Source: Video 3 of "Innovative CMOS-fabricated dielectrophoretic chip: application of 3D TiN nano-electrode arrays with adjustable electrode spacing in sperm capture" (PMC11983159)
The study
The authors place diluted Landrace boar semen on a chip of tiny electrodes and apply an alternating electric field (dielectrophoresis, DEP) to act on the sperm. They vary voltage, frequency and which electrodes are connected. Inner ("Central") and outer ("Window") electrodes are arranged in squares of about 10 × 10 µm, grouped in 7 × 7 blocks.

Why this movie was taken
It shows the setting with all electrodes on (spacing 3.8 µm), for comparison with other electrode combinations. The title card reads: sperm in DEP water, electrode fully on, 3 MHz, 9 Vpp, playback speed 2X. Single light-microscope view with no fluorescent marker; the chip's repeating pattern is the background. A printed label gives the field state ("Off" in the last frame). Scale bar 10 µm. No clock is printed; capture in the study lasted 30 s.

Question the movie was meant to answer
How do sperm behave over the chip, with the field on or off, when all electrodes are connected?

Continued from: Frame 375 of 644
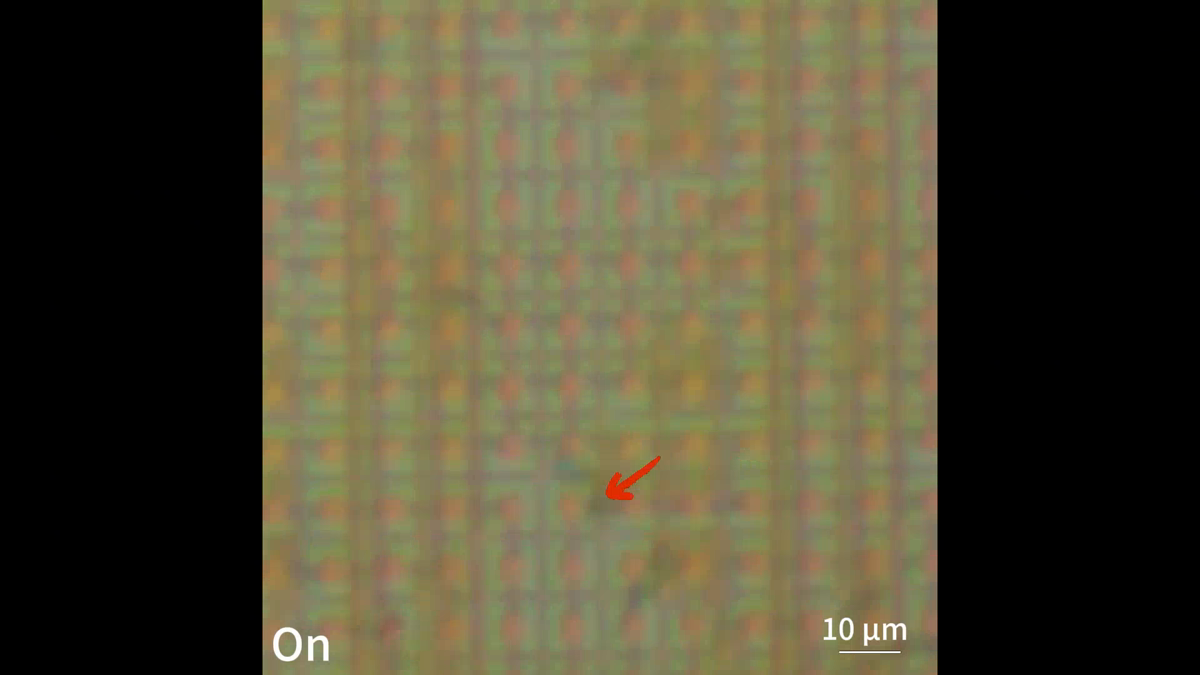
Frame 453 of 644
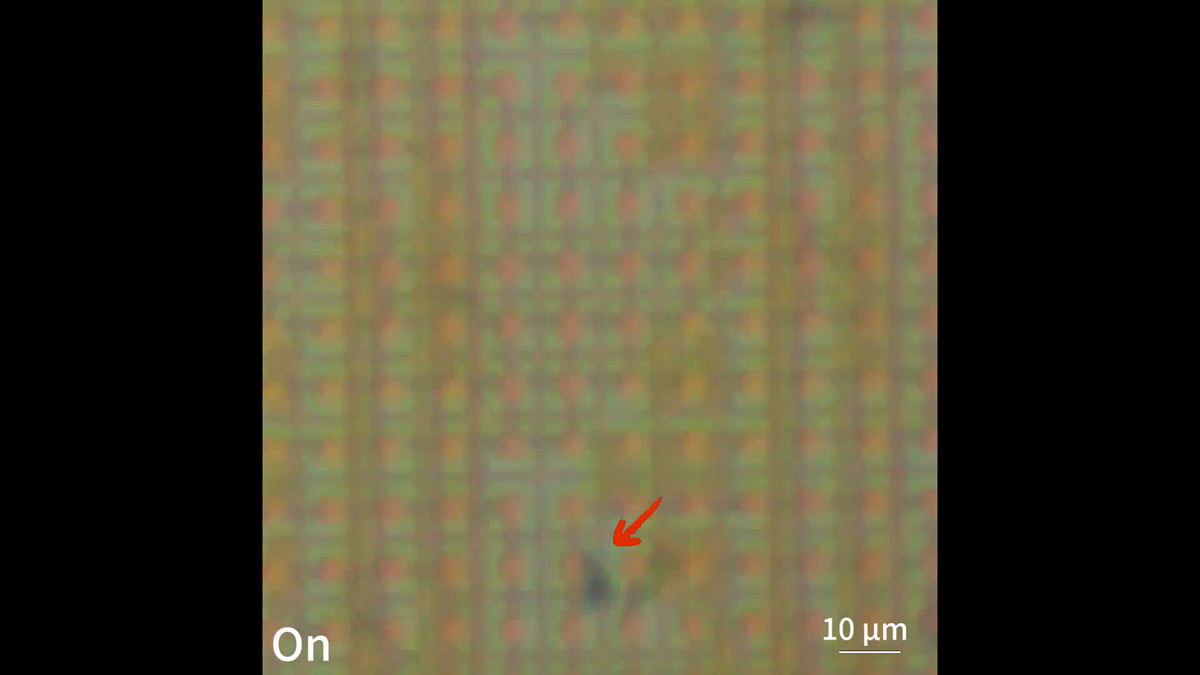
The sperm near the authors' arrow lingers around one small group of electrodes for most of this interval and then drops abruptly to the next, with the field still on, so each hold is temporary. Dark rods, bent shapes, compact bodies and faint outlines follow one another around the same place, which drifts only about 10 µm. In the last few frames the cell moves about 11 µm and becomes dark and tapered, and the arrow moves with it. At 0.067 s per frame that jump is roughly 40 µm/s, within the range of actively swimming boar sperm, so the flagellum is beating strongly and its thrust can exceed whatever attraction or adhesion delays the cell.

The sharp rod about 40 µm away is a second sperm, because both cells are visible in the same views. It and others move along the array's far side at roughly 20–30 µm per couple of seconds without being held for long, although they too turn and fade. Retention by the field, if that is what this is, remains selective.

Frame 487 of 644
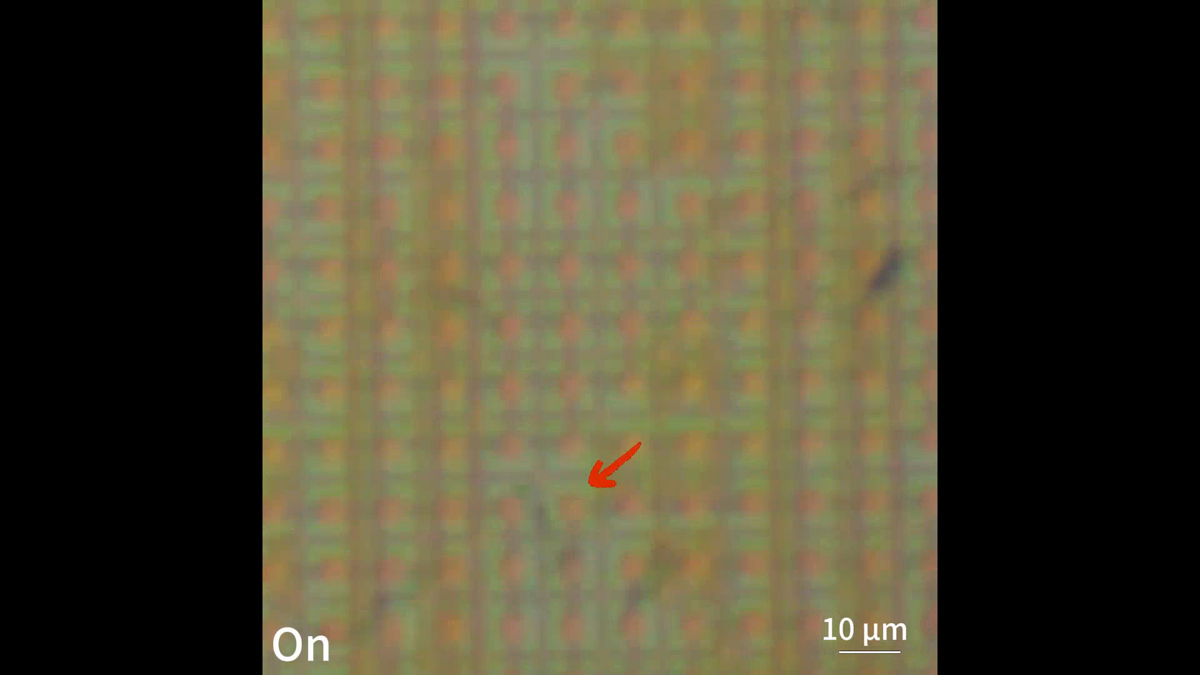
The sperm near the authors' arrow is detained again at a new spot with the field on, turning about it and not wandering freely. In about 95% of views some part of its body still covers one place beside the arrow, much as in the earlier pivoting phase, even though its centre traces roughly 65 µm for only about 12 µm of net shift. On 0.067 s per frame that is nearly 30 µm/s of swinging and swimming but about 5 µm/s net, so strong but unproductive effort fits better than a weak beat.

Its outline goes from a tapered body to a narrow rod, a curved edge, a pale bent shape, a compact rounded body and a longer streak. The flattened head is probably rolling and tilting while the flagellum turns it, with attraction, adhesion or surface contact preventing escape.

Near the array's far edge another sperm also lingers, repeatedly returning as a faint outline or sharp rod within about 10–15 µm, so detention is no longer limited to the arrowed cell. The fixed streak stays put. Neither sperm is immobilised.

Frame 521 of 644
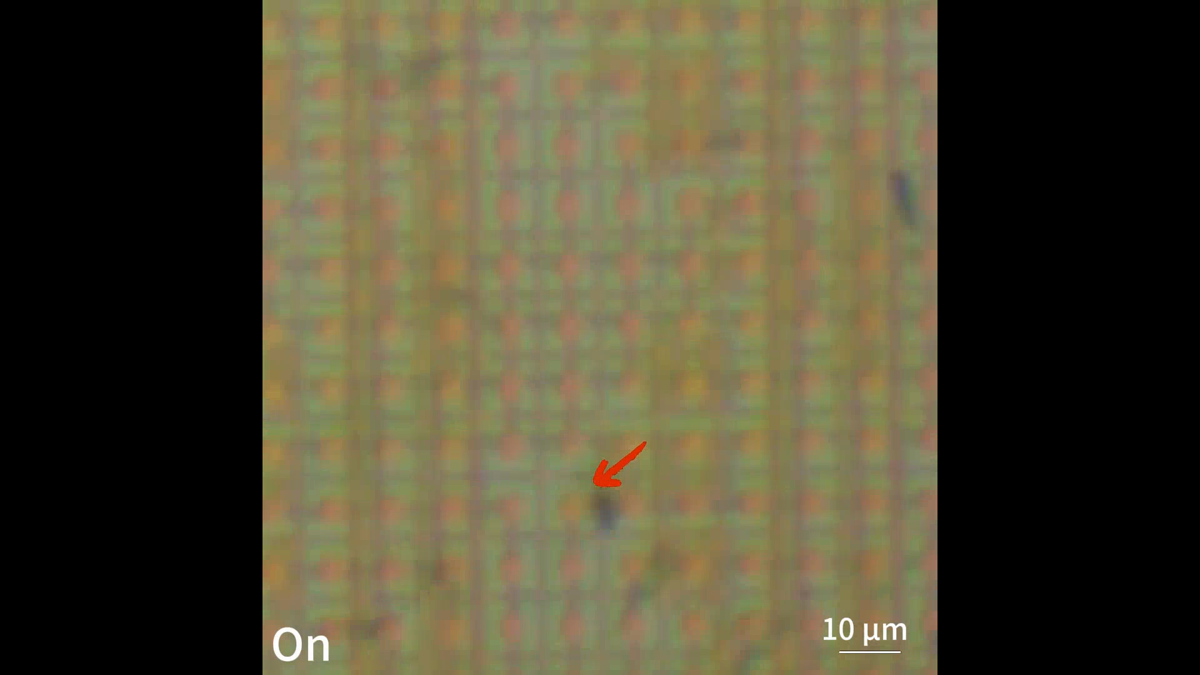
The sperm near the authors' arrow keeps turning within a patch one to two electrodes wide while the field is on, so it is active but not getting away. Its path is roughly 60 µm and its net shift about 10 µm, with repeated reversals. One spot is covered in most views but not in all, so the hold is looser than in the long pivoting phase.

Its outline changes from a pale bent shape to an arc about 14 µm long, then a compact patch, sharp dark rods and a short dark body. The pale and dark forms fit a rolling flattened head. The arc is too long for a head alone, so it probably includes bent midpiece, which would mean the flagellum is flexing.

Near the array's far edge, the second sperm turns, fades and reappears as a sharp rod, still within about 15 µm of where it has been lingering. Meanwhile a third sperm enters at the opposite side as a sharp rod and heads steadily inward past the lower electrodes. Weak field attraction or ordinary near-surface turning could explain the lingering, but passage continues alongside it.

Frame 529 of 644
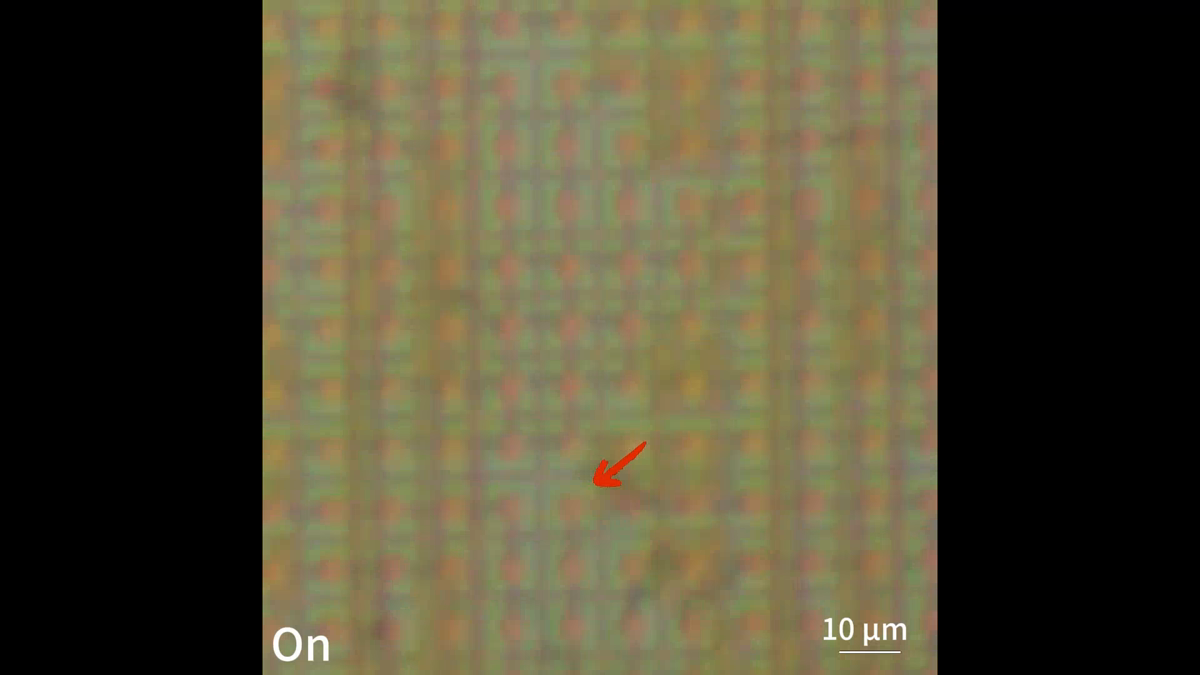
The sperm near the authors' arrow tilts partly out of the focal plane with the field still on, so it is not held flat against the electrodes. Its short dark body becomes a dark rod with a fainter segment, then a faint streak about 17 µm long, and then a dim band just beside the arrow tip. The streak is too long for a boar head alone. A tilted head plus bent midpiece would fit, and so would smearing of a fast turn within one exposure.

Other cells move too. The sperm lingering near the array's far edge dims, leaving only faint outlines, so it has probably turned or left the focal plane. The sharp, head-sized rod about 22 µm from the arrowed cell is the swimmer that entered from the side: it has crossed nearly 40 µm since its entry in about 12 frames, roughly 50 µm/s at 0.067 s per frame, and the field does not stop it. A blurred shape in the opposite upper part of the array also shifts by several micrometres, probably an out-of-focus sperm. Swimming thrust therefore clearly outweighs any field attraction for some cells, while others linger.

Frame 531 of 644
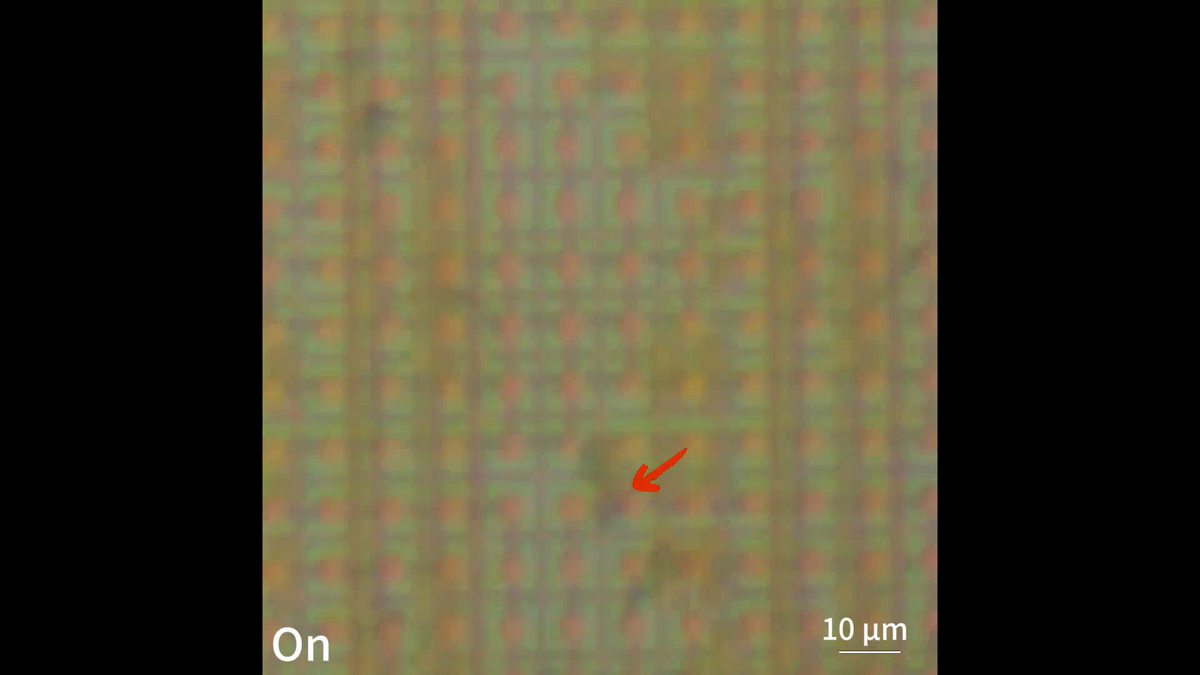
The sperm near the authors' arrow has come partly back into focus with the field on, so its fading was a brief tilt or rise and not an escape. Two dark patches about 8–9 µm apart now lie beside the arrow tip, together spanning about 14 µm in a steep line. Just before, faint darkening ran more sideways on both sides of the arrow. Since the cell can be followed without a gap, it has swung by roughly 50° while its centre moved less than a head length. That fits a head and midpiece turned by the flagellum, with the middle less in focus.

The blurred shape in the opposite upper part of the array becomes darker and more compact about 5 µm away. At 0.067 s per frame this is some 40 µm/s, plausible for a swimming boar sperm coming into focus. The fixed streak stays put, so the chip did not shift, and neither cell is firmly held.

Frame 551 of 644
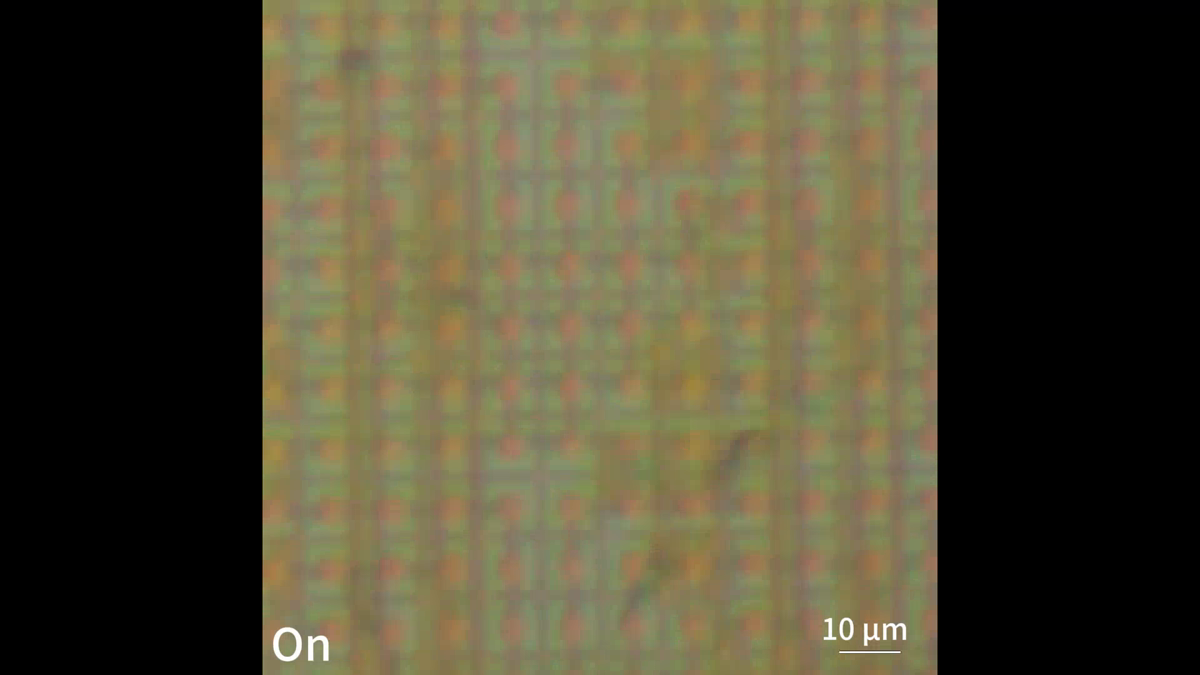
At least two sperm now share the electrodes near the authors' arrow, and the long-detained cell begins to leave with the field still on. A second sperm approaches from the lower side and the two outlines cross beside the arrow. A sharp horizontal rod then lies left of the arrow tip while a fainter upright streak shows about 13 µm away. Next, a compact dark body sits below the tip and a sharp, head-sized rod lies about 22 µm from it, too far apart to be one head. The two can no longer be told apart with confidence after this crossing, although the arrowed cell had been followed without a gap until then.

By the end, faint outlines and a curved streak about 12 µm long lie on the side away from the old anchor spots, some 15–25 µm from them. The arrow is gone, though the field is still on. So the cell's detention ends, or is handed on to other electrodes, before any switch-off. A collision or hydrodynamic push by the newcomer could have helped to dislodge it.

Another cell, in the opposite upper part of the array, shifts about 10 µm while alternating between rod and compact outlines, as a rolling flattened head would.

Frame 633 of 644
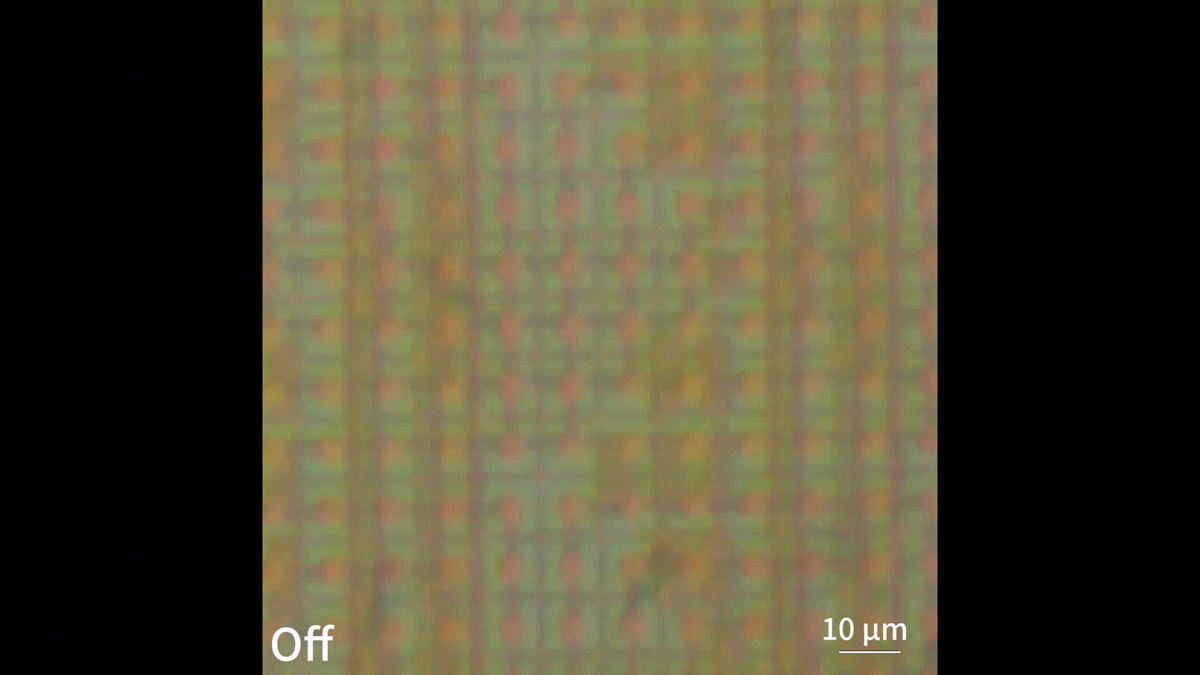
Switching the field off removes any dielectrophoretic force, yet the sperm show no abrupt collective release. Two sperm that had already moved off the former arrow position go on turning within about 10–15 µm of each other for some 25 frames, or 1.7 s at 0.067 s per frame. They then separate. One travels about 40 µm away toward the opposite upper part of the array, alternating between sharp rods, bent outlines and blur, at a net speed of roughly 13 µm/s; the other fades nearby. Another dark body briefly crosses the array's lower edge.

If the traveller is the formerly arrowed cell, net progress has resumed after a field-on period in which it gained only about 12 µm in some 27 s. That fits release from a weak hold. However, departure began shortly before the switch and its identity was lost when two cells crossed, so ordinary flagellar swimming explains it too.

Of two faint bodies on the opposite side, the low one has kept the same place, with changing outline, in field-off and field-on views alike. It is probably a sperm attached to the surface, which shows that adhesion can detain a cell without any field. Field-dependent holding is suggested here but not proven.

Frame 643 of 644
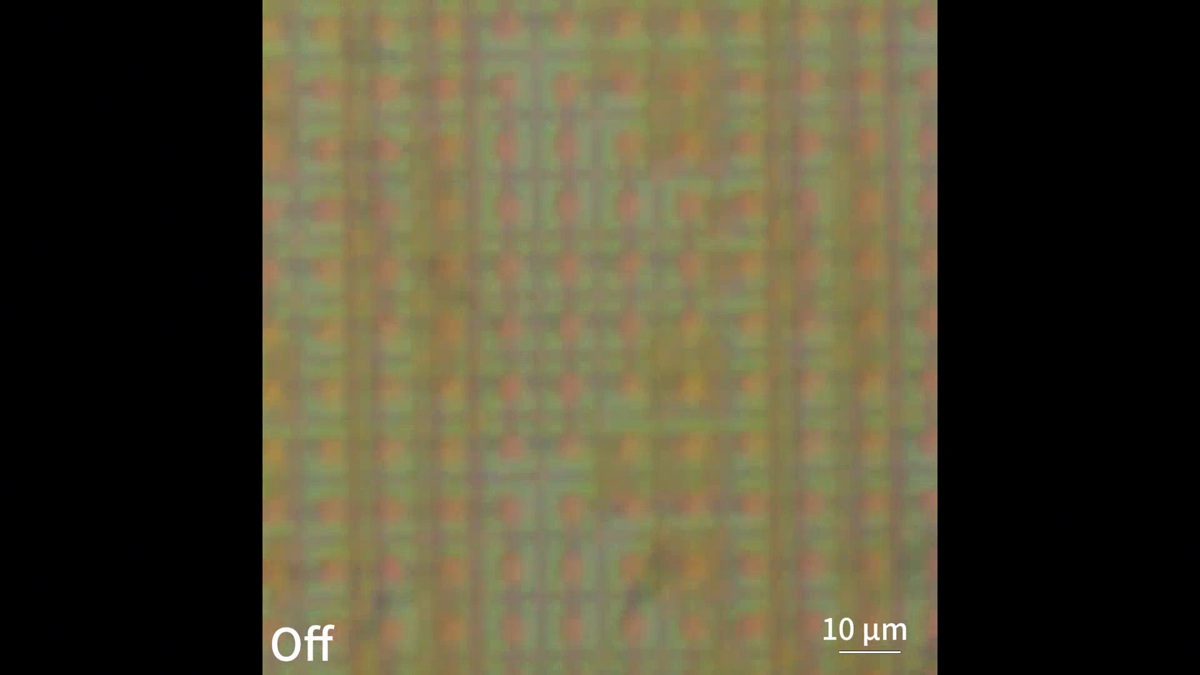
With the field off, sperm still move independently over the electrodes, so the movie ends without a collective release. Near the array's far edge a blurred dark body sharpens into a dark rod about 8–9 µm long, a good match for a boar head turned edge-on, and then fades by the final view. It is one swimmer drifting in and out of focus: over the last second or so it has covered roughly 18 µm, about 20 µm/s at 0.067 s per frame. Flagellar thrust with a rolling or tilting head explains this brief flash, though drift could contribute.

The sperm that had travelled away from the former arrow position is now a broad, blurred body on the opposite side, probably rising out of the focal plane. The low faint body below it keeps its place while its outline changes, consistent with attachment to the surface. The fixed streak has not moved. Swift passage, slow departure and lingering all occur without electrode attraction, so the earlier detention with the field on is not by itself proof of capture, though a weak effect on some cells remains likely enough to test.

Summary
Boar sperm swim by dynein-driven bending of the flagellum, which also rolls the flattened head. On this chip an uneven 3 MHz field adds a polarisation force that must overcome thrust and drag to hold a cell. After the title card (frame 1), the field is off until about frame 108, on until about frame 558, then off again. With the field off, one sperm swims nearly 40 µm inward while another circles in a loop about 25 µm across (by frame 123). Once the field is on, the inward swimmer slows beside the authors' arrow (frame 139). It then stays in a patch about 30–40 µm across for some 400 frames, gaining only about 12 µm net while constantly turning. It hops between neighbouring holding spots, pivoting on one for about 110 frames (seen in frames 239–277), then stepping to others (frames 315–521). Other sperm drift or swim past, and one lingers at the far edge (by frame 521). The arrowed cell moves off with the field still on, as a second sperm crosses it (frame 551). With the field off (frames 633–643) one sperm travels away. If the 450 or so field-on frames are the 30 s capture, a frame is about 0.067 s. An oblique streak that stays fixed throughout is adhered material or a chip mark.

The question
The movie answers partly. With all electrodes connected and the field on, one motile sperm is detained for about 27 s without being immobilised. Its net progress falls from about 1.1 µm per frame before the field to about 0.03, and one sperm leaves at about 0.9 after switch-off (frames 123–633). This is what loose, repeatedly broken capture would look like. It is not proof: it rests on one clear cell, which began leaving before the switch-off and whose identity was lost when two cells crossed (frame 551). Other sperm pass unhindered with the field on (frame 529), and circling (frame 123) and attachment (frame 633) occur without it. So firm or collective capture is not seen, and flagellar thrust can break whatever hold exists. This movie alone cannot rank this setting against other electrode combinations. Its card says DEP water where others from the study say DEP buffer, so the medium may differ too.

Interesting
1. The arrowed sperm keeps part of its body over one spot for about 7 s, then hops roughly an electrode pitch to the next (frames 239–315, and again by frames 375–487). Before the field, the same cell covered no spot in more than about half its views. This could be repeated weak field trapping or partial adhesion, overcome by thrust. Confidence is high for the detention and low to moderate for its cause. Repeated field switching on the same motile cells, with a no-field control, would separate them.

2. Head outlines alternate between narrow dark rods and broader pale or bent shapes, with the field off as well as on (frames 123, 239 and 521). A rolling flattened head with bent midpiece explains this well, and an arrowed dead sperm in the study's control holds one orientation in the field, so the turning is probably flagellar. Confidence is moderate. High-speed imaging with a head stain could measure roll rate with the field on and off.

3. Only some sperm are detained: one crosses at roughly 50 µm/s while the arrowed cell stays put (frame 529). Faster beating, greater height above the electrodes or membrane state could decide which cells are held. Confidence is low. Tracking height and beat frequency of labelled sperm in DEP water and in buffer would distinguish these.

